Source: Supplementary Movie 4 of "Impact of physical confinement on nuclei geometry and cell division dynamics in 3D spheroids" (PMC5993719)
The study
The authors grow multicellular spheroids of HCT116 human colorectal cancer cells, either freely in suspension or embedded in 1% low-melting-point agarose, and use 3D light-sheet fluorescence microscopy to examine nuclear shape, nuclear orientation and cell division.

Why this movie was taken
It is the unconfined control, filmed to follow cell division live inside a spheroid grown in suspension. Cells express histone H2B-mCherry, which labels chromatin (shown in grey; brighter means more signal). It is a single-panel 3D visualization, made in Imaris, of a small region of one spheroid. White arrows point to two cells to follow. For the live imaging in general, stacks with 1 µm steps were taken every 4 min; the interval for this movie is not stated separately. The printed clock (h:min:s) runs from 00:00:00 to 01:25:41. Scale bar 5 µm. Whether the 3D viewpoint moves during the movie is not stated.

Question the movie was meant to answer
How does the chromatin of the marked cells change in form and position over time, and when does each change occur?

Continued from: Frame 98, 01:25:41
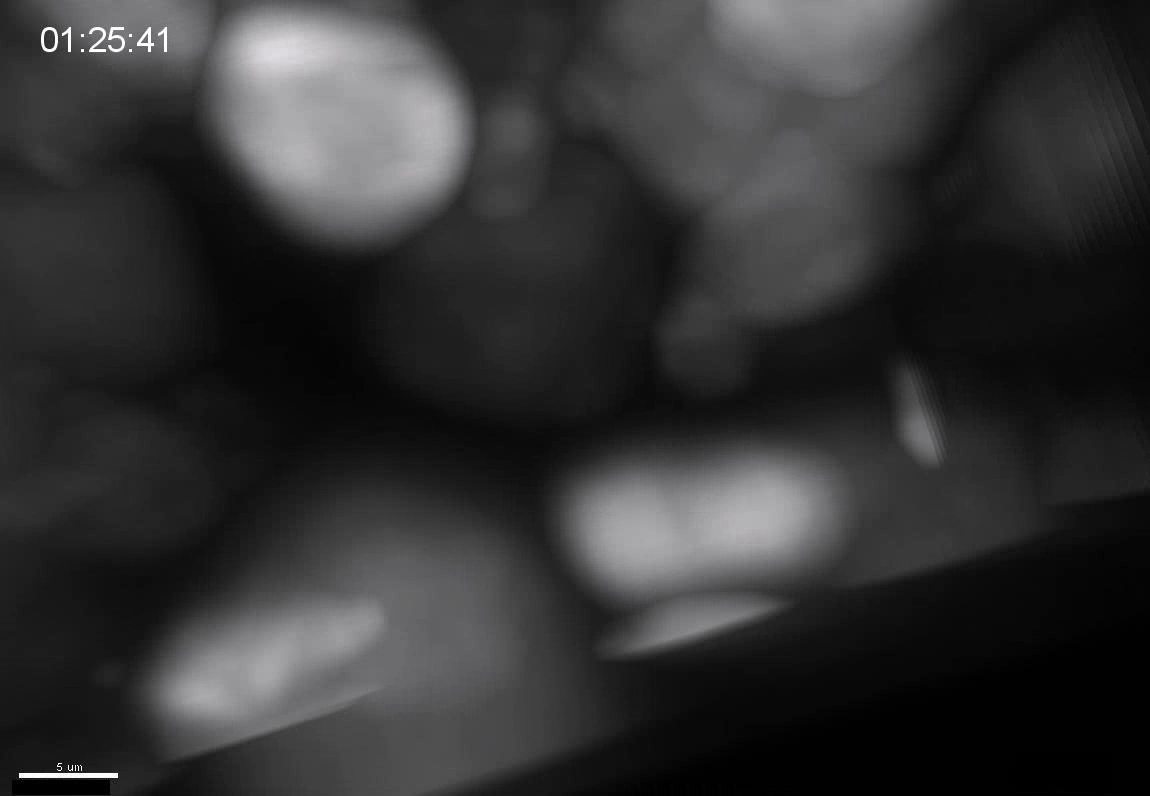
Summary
H2B-mCherry shows each marked HCT116 cell packing its DNA into chromosomes, aligning them, separating the sisters and rebuilding two nuclei. The unlabelled spindle presumably moves the chromosomes, and cohesin cleavage presumably releases the sisters. The lower cell begins in prophase, with likely envelope breakdown by 2:39. Its chromosomes spread as a rosette by 10:36, draw into a band by 18:33-22:05 and form a plate by 34:27. Two sets are suggested at 37:59 and clearly separated at 42:24. They dim from 50:21 and broaden into smooth nuclei by 58:18.

The upper cell keeps a rounded nucleus until about 25 min, then notches at 26:30 and is in prometaphase by 30:02. Its chromosomes form rings and bands of changing shape. A split is possible at 1:06:15 and clear at 1:09:47, and telophase signs appear at 1:17:44. No neighbouring nucleus visibly divides; one overlapping the large nucleus shows coarse bands late on, either striping or early condensation. Changes come in steps of about 4 min, so fast events are unresolved.

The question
The movie answers this partly: clearly for the order of chromatin changes and approximate timing, less so for position. In the lower cell, clumped chromatin (00:00) becomes a rosette (10:36), a plate (34:27), two sets 12-13 µm apart (42:24) and smooth nuclei (58:18). In the upper cell, an intact nucleus becomes clumped (30:02), a ring (37:59-50:21), a band (1:01:50), two sets 9 µm apart (1:09:47) and telophase masses (1:17:44-1:22:09). Metaphase onset in the upper cell is uncertain because its plate probably tilts. Field drift and possible viewpoint changes blur absolute movement, and clipping at 1:25:41 hides its final spacing.

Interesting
First, both cells took about 40 min from likely envelope breakdown to clearly separate sisters, 40-42 min in the lower and 40-43 min in the upper, despite different chromosome arrangements on the way. In the study's agarose-confined division movie, one cell took roughly 80-90 min. Confinement could delay anaphase, but single cells are weak evidence. Imaging tubulin, kinetochores and Mad2 every 30 s in many cells of both kinds would test it.

Second, the unconfined upper cell held an open ring with a clearing up to 5 µm wide (45:56), though the study's example of confined metaphase is an open ring and its unconfined one a filled plate. In HeLa cells, an equatorial ring precedes firm attachment to both poles (PMC5832872), so a ring may mark stage rather than confinement. Confidence is moderate; kinetochore labels and 3D views timed from envelope breakdown would separate these.

Third, the lower cell's daughter nuclei approached each other, from about 14 µm (50:21) to 10 µm (1:09:47), while two unmarked neighbours kept their spacing of about 9 µm. Post-mitotic respreading or neighbour pressure could recentre nuclei. Confidence is moderate, since rotation of the pair into depth could mimic it; 3D tracking with membrane labels and myosin or microtubule inhibition after cytokinesis would help.

